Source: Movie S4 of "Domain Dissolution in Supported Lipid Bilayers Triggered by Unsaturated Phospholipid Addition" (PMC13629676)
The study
The authors burst giant unilamellar vesicles on glass to form flat supported lipid bilayer (SLB) patches with coexisting liquid-ordered (Lo) and liquid-disordered (Ld) phases, then add liposomes of defined composition and film the patches by fluorescence microscopy. This is a synthetic membrane system, with no cells.

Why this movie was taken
It tests liposomes whose composition matches the patch. The patch is DOPC/DPPC/cholesterol 2:2:1; 100 μL of 0.1 mg/mL liposomes of the same 2:2:1 mixture is added. Left panel (TRITC, red): TR-DHPE, marking the Ld phase. Middle (FITC, green): TF-Chol (fluorescent cholesterol), marking the Lo phase. Right: overlay. 100× objective. The printed clock runs from 00:00:00 to 00:20:00 (20 min). Scale bar 5 µm.

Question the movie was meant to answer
When liposomes of the same composition are added, what happens to the patch, to its Lo and Ld areas, and to the distribution of each marker over time?

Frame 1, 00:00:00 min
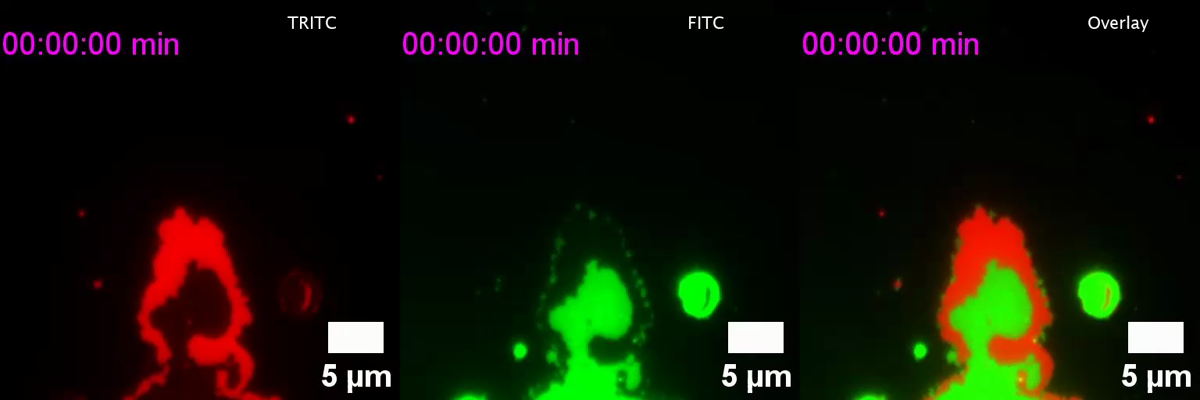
The patch is a single bilayer left on glass by a burst giant vesicle, and its lipids have sorted into two fluid phases. Saturated DPPC packs with cholesterol into the thicker Lo phase, while unsaturated DOPC dominates the looser Ld phase, where bulky TR-DHPE fits better. The mismatch in thickness and packing costs energy along the phase boundary, and this line tension normally favours few, smooth-edged domains, though friction with the glass can slow rounding.

Here the separation is already well developed: TF-Chol fills a broad Lo interior and TR-DHPE is largely excluded from it, forming a continuous Ld belt between that core and most of the bare glass. The patch's outer edge is jagged and dotted with small TF-Chol-rich spots, possibly tiny Lo domains or lipid remnants pinned there. A separate round TF-Chol-rich body with a TR-DHPE crescent is probably an unruptured vesicle or a small phase-separated patch.

Matched 2:2:1 liposomes should supply lipid without greatly shifting the overall composition. They could stay inert, adsorb, or fuse and spread the patch over free glass; if they fuse, the two markers will show whether Lo and Ld grow in proportion. No such uptake can be judged from this starting frame.

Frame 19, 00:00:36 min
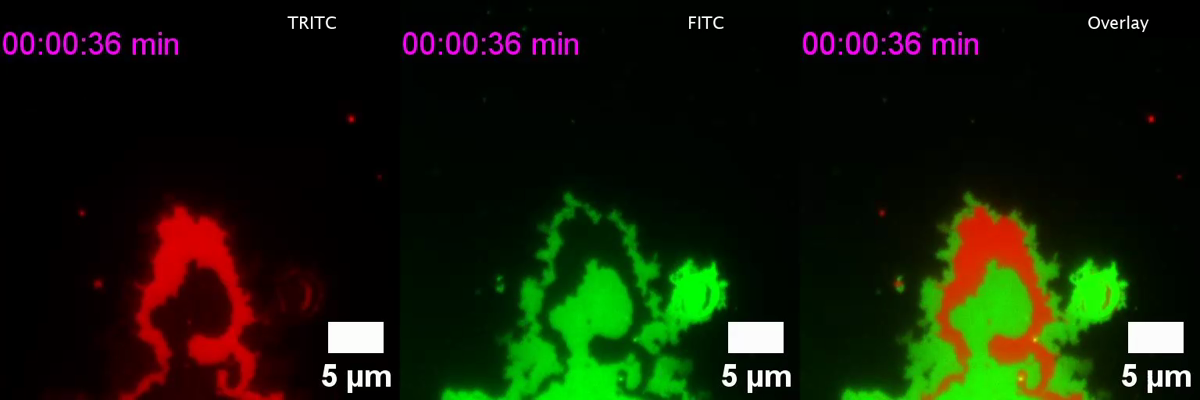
The patch is gaining membrane at its free edge, so the matched liposomes are not inert. They probably dock and rupture at the exposed bilayer rim, where the cost of an open edge favours fusion; free membrane edges have been reported to catalyse the fusion of small lipid vesicles (cited in PMC9097520). The TF-Chol spots there grow and link into a nearly continuous fringe, then spread as ragged lobes, fastest along the lower flanks; they were probably early seeds of this growth rather than inert remnants. Glass adhesion likely keeps the lobes from rounding.

Growth is not proportional between the markers: the TR-DHPE belt dims slightly and nearly keeps its outline, apart from a short finger starting on the right flank, while the new membrane is TF-Chol-rich and TR-DHPE-poor. That suggests Lo-like membrane, but if the liposomes carry no TR-DHPE, unresolved mixed domains remain possible. TF-Chol could come from the liposomes or from the patch.

The round body sprouts from its own rim and its outgrowth meets the patch's by about 32 s, so at least part of it is open bilayer, which weakens the intact-vesicle reading.

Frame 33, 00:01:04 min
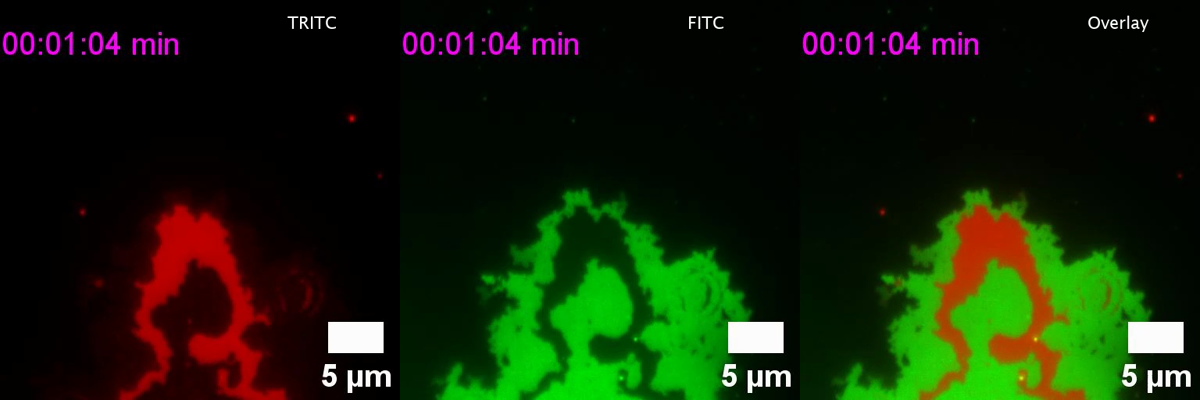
The new membrane has become a continuous fluid sheet, and TF-Chol is probably diffusing through it. The round body stays intensely TF-Chol-rich until about 40 s. As its bridge to the patch widens, it fades to match its surroundings by about 56 s, while the gap between them fills. Photobleaching would not be expected to level only the brightest region, so TF-Chol probably drains into lipid delivered by the liposomes. This favours the existing membrane as a major TF-Chol source, though labelled liposomes are not excluded.

Edge growth stays fastest at the flanks and around the body, slower at the apex, leaving small unfilled holes. A TF-Chol-rich satellite joins the left flank and its TR-DHPE spot fades, while isolated spots persist, which hints at dilution on merging.

The Ld belt is also starting to spread: its apex creeps out by about 0.3 µm and its right-flank finger lengthens, while the core boundary stays put; the body's TR-DHPE crescent survives. TR-DHPE dims in the belt and rises faintly in the new membrane beside it, so some is probably leaking into the sheet, with bleaching and the belt's own expansion adding to the loss.

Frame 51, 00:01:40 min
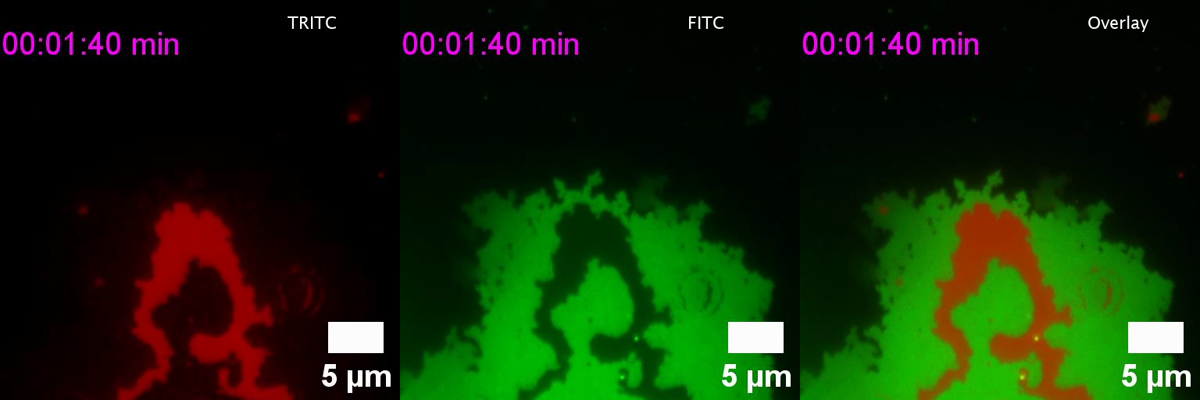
The sheet keeps taking in lipid at its edge, and the newest membrane is poor in TF-Chol when it forms. A lobe beside the apex appears faint at about 1:12 and brightens by 1:20. By 1:40 TF-Chol falls gradually from the older membrane toward the fast-growing upper left margin. Bleaching would not make that gradient, so the liposomes probably carry little or no TF-Chol, and the marker diffuses outward from the patch as lipid arrives faster than it can even out. Most of the small holes close as the flanks advance; the apex still grows as thin branches.

An isolated remnant far from the patch opens out onto the glass. Its compact TR-DHPE spot blurs at 1:36, and a TF-Chol island several square micrometres in area appears beside it within the next 4 s, where almost no TF-Chol signal was seen before. So sudden a step fits a small vesicle or folded membrane bursting flat, its dye previously quenched or out of focus, better than gradual lipid uptake. The TR-DHPE spot at the left margin softens as the sheet reaches it.

The Lo core keeps its outline while the Ld belt creeps outward by about 0.2 µm at its apex and TR-DHPE dims. TF-Chol spread alone therefore does not show that Lo is growing: the new sheet's phase remains uncertain.

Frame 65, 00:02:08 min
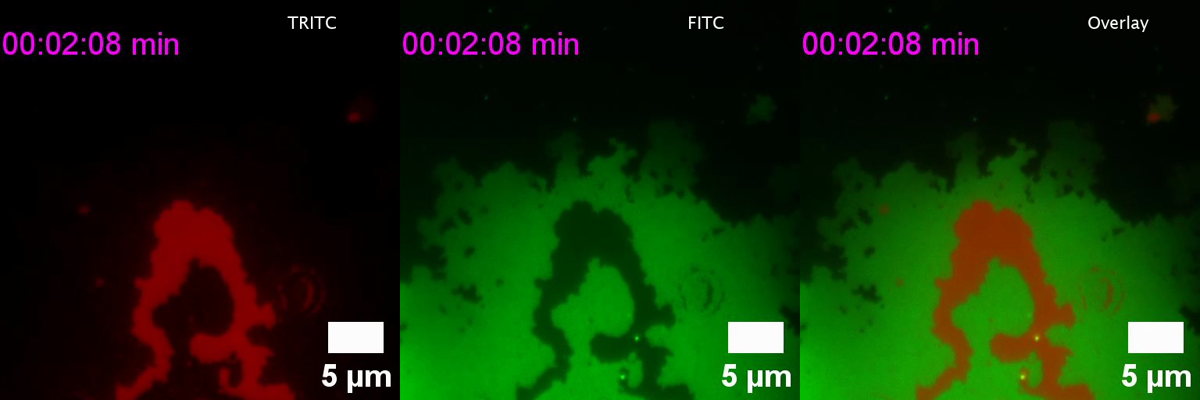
The matched liposomes are probably also laying down TF-Chol-free bilayer on bare glass, beyond the visible sheet. A small remnant to the right of the patch gives the best evidence: it opens into a compact TF-Chol island at 1:48, holds its total TF-Chol until 2:00, then turns within 4 s into a broader, dimmer patch as its TR-DHPE spot vanishes. Dye that stays put and then escapes in one step suggests that the island merged with unlabelled membrane. The right flank, which moves little until about 1:52, likewise gains several micrometres of TF-Chol-containing membrane by 2:00. Its upper border is lobed and sharp, but to the side TF-Chol grades smoothly away, at a speed that suits lipid diffusing through fluid bilayer at about 1 µm²/s. In such places the TF-Chol front may mark only how far the dye has travelled, not the membrane edge.

TF-Chol also floods the lower left from about 1:52, and by 2:08 that corner is slightly brighter than the Lo core. The apex broadens into dim lobes. TF-Chol dims in the older sheet, consistent with dilution, but also in the belt-bounded core, so bleaching probably contributes.

The Ld belt gains about 0.3–0.4 µm at its apex, and its right-flank finger thickens. Its edges look slightly smoother, perhaps line tension slowly rounding it.

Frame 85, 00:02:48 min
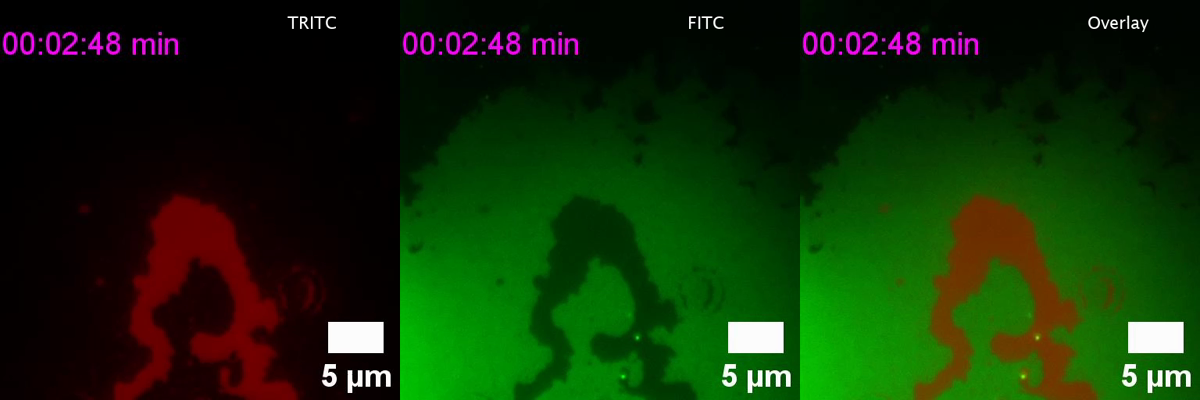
The sheet advances quickly over the glass above the apex, previously the slow side. Its front moves roughly 6 µm in 40 s, probably as the liposome-fed branches widen and join, and most gaps behind them close. The left front stays dim but ragged and sharp, so there TF-Chol probably still traces a real bilayer edge. To the upper right it fades smoothly around a few remaining holes, so the true edge is less certain. The remnant there keeps a compact island until about 2:16; by 2:24 its TR-DHPE spot has nearly gone and its TF-Chol has run out into a dim, irregular shape ahead of the bright front, probably by merging with unlabelled bilayer.

The lower left keeps brightening until about 2:36 while the patch's core dims. Bleaching or dilution of the membrane in view cannot explain a local rise above the core, so dye is probably feeding in from labelled membrane outside the field. That could be another patch or the part of this patch that continues out of view.

The Ld belt grows as well: its apex advances by about 0.6 µm, filling in its two-lobed top, and Ld area in the upper belt rises by roughly a seventh, while the core boundary holds. The round body's TR-DHPE arcs keep their outlines. Ld-preferring lipid is therefore probably reaching the belt through the new sheet.

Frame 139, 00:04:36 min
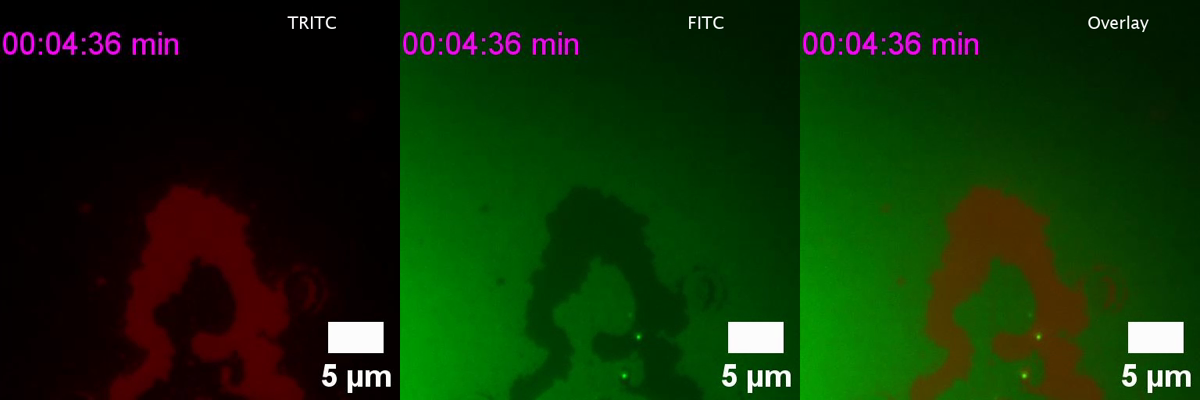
The lipid sheet has now closed over the visible glass. The last gaps shrink by 3:04 and the sharp TF-Chol front is gone by 3:24, so this growth front has run out of free edge here. It probably merged with faintly labelled membrane already laid down beyond it. TF-Chol then keeps spreading through the joined fluid, and its slope away from the lower left becomes shallower; the remaining slope may be partly uneven illumination.

The Ld belt keeps widening after closure. Its apex and especially its right shoulder creep outward by roughly 1 µm, with no matching retreat on the core side, and from about 3:20 its right flank reaches the near side of the round body. This suggests net Ld gain, probably from liposome-derived, DOPC-rich lipid that reaches the belt through the sheet. TR-DHPE dims as the belt widens, consistent with dilution, though bleaching probably contributes. The belt still excludes TF-Chol at a sharp boundary, so the adjoining sheet behaves as Lo-like, although small mixed domains could remain unresolved.

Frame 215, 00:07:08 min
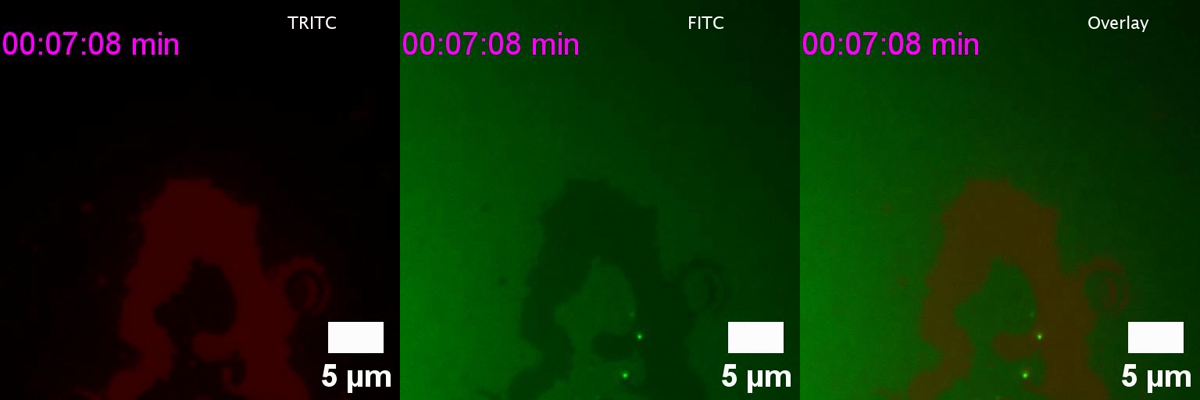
The Ld phase keeps growing slowly into the closed sheet. The belt creeps outward by roughly 0.5 µm on its left flank, 0.8 µm at its apex and 1 µm at its right shoulder, while its core-side boundary barely moves. This one-sided gain suggests the lipid arrives through the sheet, either from liposomes still adding material or from small Ld domains, too fine to resolve, draining into the belt. The round body's Ld arcs also extend and become continuous with the belt: the upper arc joins the right shoulder at about 5:30, and by about 7:00 the ring is almost one Ld region with the patch.

Two small TR-DHPE spots left of the belt persist and also exclude TF-Chol, so they are probably small Ld domains. They do not visibly shrink, so they are unlikely to be feeding the belt much.

TR-DHPE dims evenly across the belt, by more than its modest widening would dilute it, so bleaching or leakage into the sheet probably contributes. TF-Chol falls most where it was highest, at the lower left, as expected if diffusion is evening it out while bleaching lowers it overall. It remains excluded from the belt, so phase separation survives.

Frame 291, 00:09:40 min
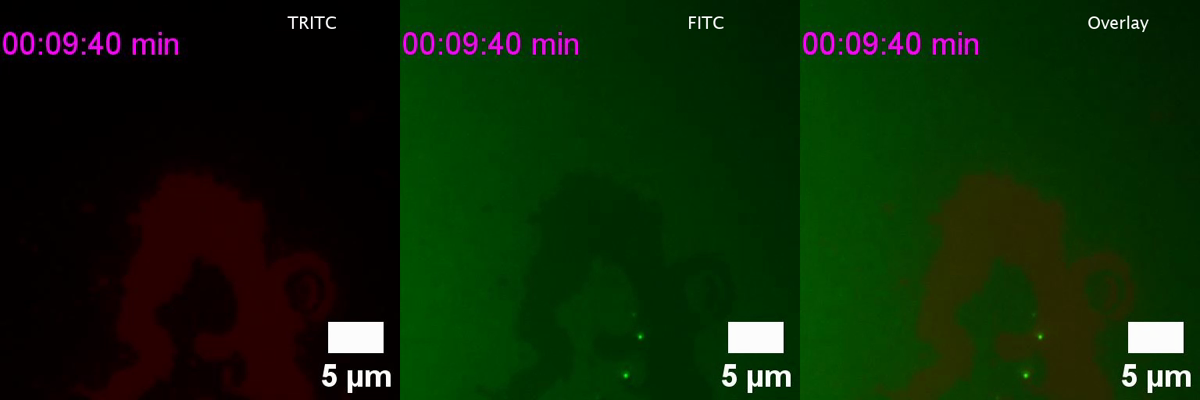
The Ld phase is still gaining area slowly, long after the sheet closed. Its outer boundary creeps out by about another 0.5 µm at the apex and 0.7 µm at the right shoulder, slower than in the previous interval, while the boundary with the enclosed Lo core stays nearly fixed. Lipid therefore still seems to be reaching the belt from the sheet side, probably as unresolved Ld domains or DOPC-rich lipid join it. The round body's Ld ring, already merged with the right flank, thickens on its outer side, so it is gaining lipid from the sheet too.

The advancing edge stays bumpy, with small protrusions on the upper left, which weakens the earlier idea that line tension is rounding the belt. Patchy addition of lipid and drag from the glass probably outpace any smoothing.

Both markers dim nearly everywhere, including the enclosed core, so bleaching probably dominates now. TF-Chol is still excluded from the belt, and the small Ld spots persist, though faintly: the phases remain separate.

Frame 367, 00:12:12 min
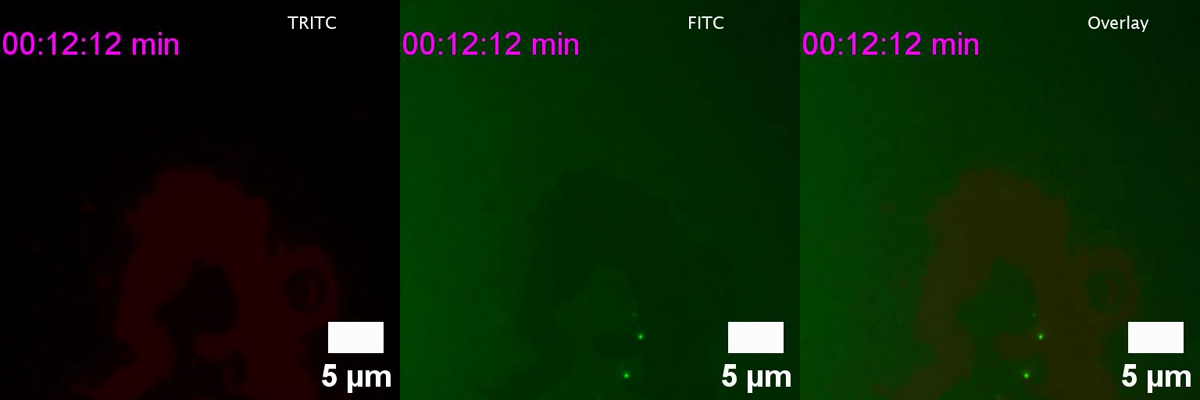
The Ld phase is still creeping into the sheet. As since the sheet closed, Ld rather than Lo visibly gains ground here. The TR-DHPE belt advances by no more than about 0.5 µm at its apex and right shoulder, while its boundary with the enclosed Lo core stays put. The round body's Ld ring, now part of the same Ld area as the belt, also spreads outward around its TR-DHPE-poor centre. DOPC-rich lipid or tiny Ld domains are probably still joining from the sheet side.

TF-Chol contrast is fading: the sheet and core dim toward the belt's level, and the round body's pattern is nearly lost. Weaker sorting of TF-Chol could do this, but the TR-DHPE core boundary keeps its shape, so the phases have not visibly mixed. Bleaching over a constant background is the likelier cause, so the lost contrast should not be read as the phases becoming alike.

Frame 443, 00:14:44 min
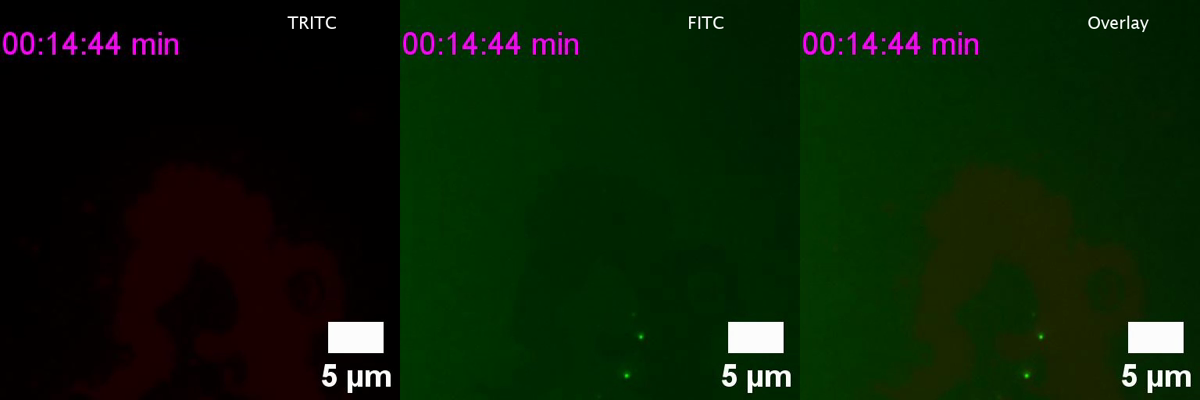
The Ld phase keeps inching outward, and the slow exchange set up after the sheet closed seems still to be running. The TR-DHPE belt gains about 0.3–0.4 µm at its apex, left flank and right shoulder. The round body's ring also spreads slightly outward and remains joined to the right flank. The enclosed Lo core keeps its shape, so the core is not visibly being consumed; Ld-preferring lipid probably still arrives from the sheet side.

TF-Chol now barely distinguishes belt from sheet, but TR-DHPE still stops at the same core boundary, which argues against the phases having mixed. Bleaching of both dyes remains the likelier cause. The two bright TF-Chol-channel points at the patch have been there since the first frame, keep their place on the membrane and do not fade as it dims. They are probably particles stuck to the membrane or glass, and should not be counted as newly docked liposomes.

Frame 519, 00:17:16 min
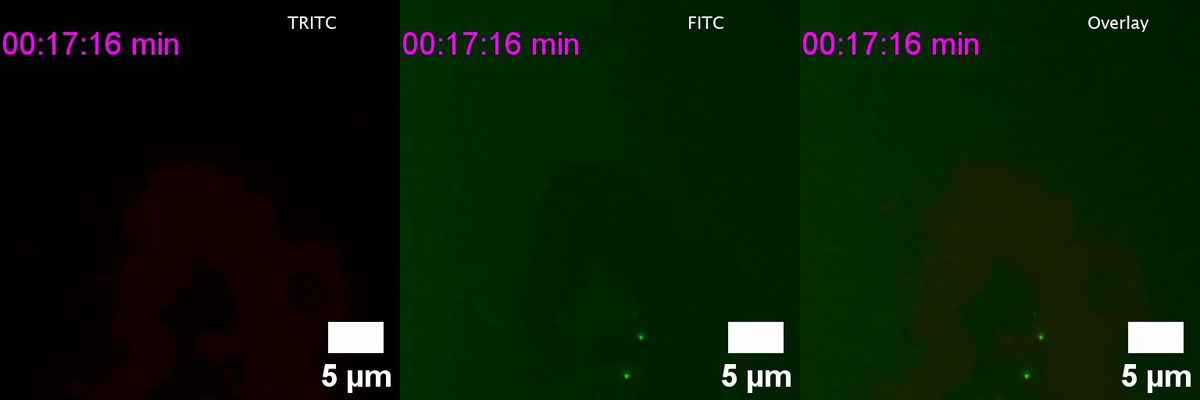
The Ld phase is still creeping outward, though more slowly. The TR-DHPE belt gains about 0.3 µm at its apex and 0.2 µm at its right shoulder, near the limit of optical resolution, and its outer edge stays bumpy. The enclosed Lo core keeps its shape, and the round body's Ld ring stays joined to the right flank. Because growth has slowed step by step since the sheet closed, the supply of Ld-preferring lipid from the sheet has probably declined rather than stopped.

TF-Chol still faintly outlines the core against the belt, supporting the view that sorting survives and that bleaching, rather than phase mixing, erased most of the contrast. TR-DHPE dims further across the belt without any visible gain in the surrounding sheet, so bleaching explains this better than leakage, though very dilute dye would be invisible there.

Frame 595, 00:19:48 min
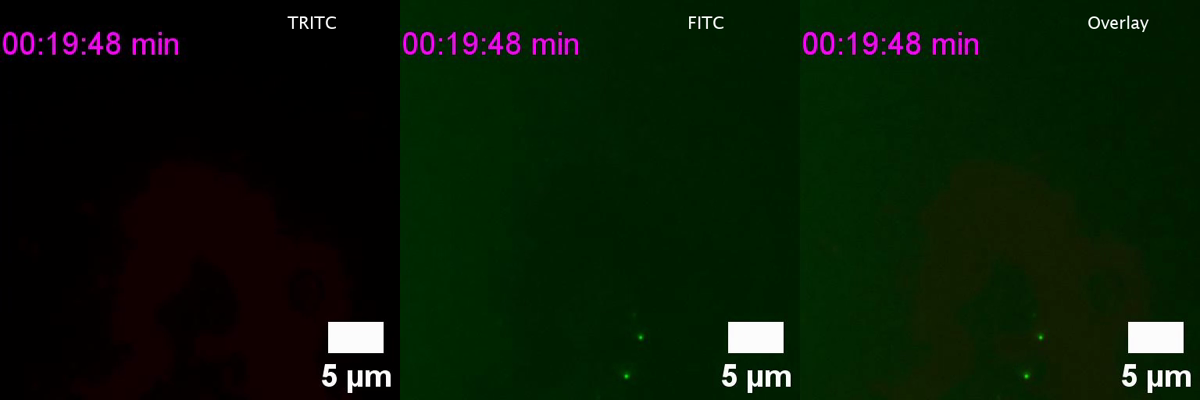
The phase pattern hardly changes in this last interval. The TR-DHPE belt keeps its bumpy outer edge, its apex no longer advances measurably, and any creep at the right shoulder is at most about 0.2 µm. The Lo core keeps its shape and sharp boundary, and the round body's Ld ring stays joined to the right flank around its own small TR-DHPE-poor centre. A faint Ld spot left of the belt also persists. Growth has therefore slowed almost to a stop, probably as the supply of Ld-preferring lipid falls, although the dim signal could hide a slower continuation.

TF-Chol's outline of the core fades to the edge of detection by about 19:20, so TF-Chol hardly reports sorting any more; TR-DHPE now carries the evidence that two phases coexist.

Over the 20 min, matched liposomes therefore appear to have extended the patch into a continuous, TR-DHPE-poor sheet within about 3.5 min, while the Ld belt widened from the first minutes onward without dissolving the original Lo and Ld areas. Whether the sheet is uniform Lo or finely mixed remains unresolved.

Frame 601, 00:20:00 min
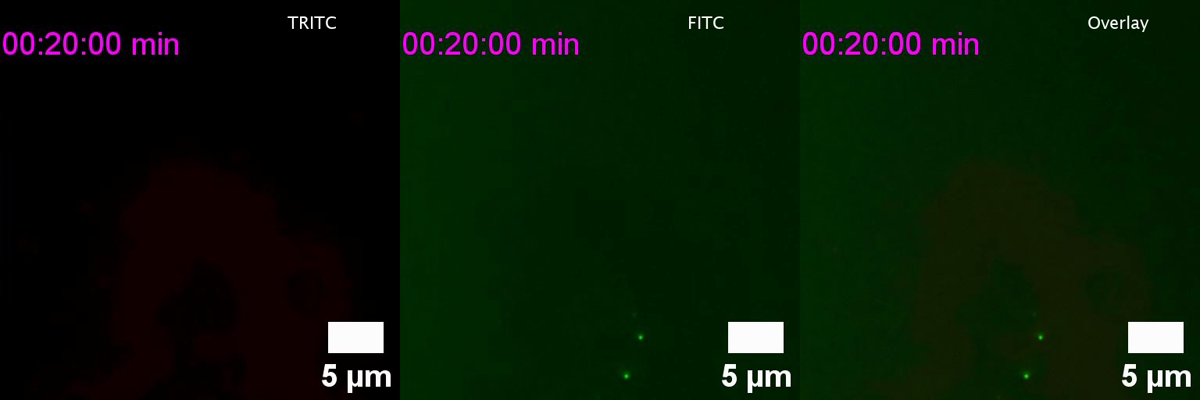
The membrane did not visibly change in these last 12 s: TR-DHPE still marks the same bumpy Ld belt, the sharp edge of the enclosed Lo core and the round body's joined ring, while TF-Chol barely reports sorting. That is expected even if lipid exchange continues, because the last clear Ld growth, about 0.3 µm in 2.5 min, would move the boundary only about 0.02 µm here, well below optical resolution. Lipid delivery may have run down, but bleaching hides any slow remainder.

The persistent core boundary does show that Lo and Ld still coexist after 20 min. This fits liposomes of matched composition, which should add membrane without pushing the mixture out of its two-phase region, although the phase state of the new sheet remains unresolved.

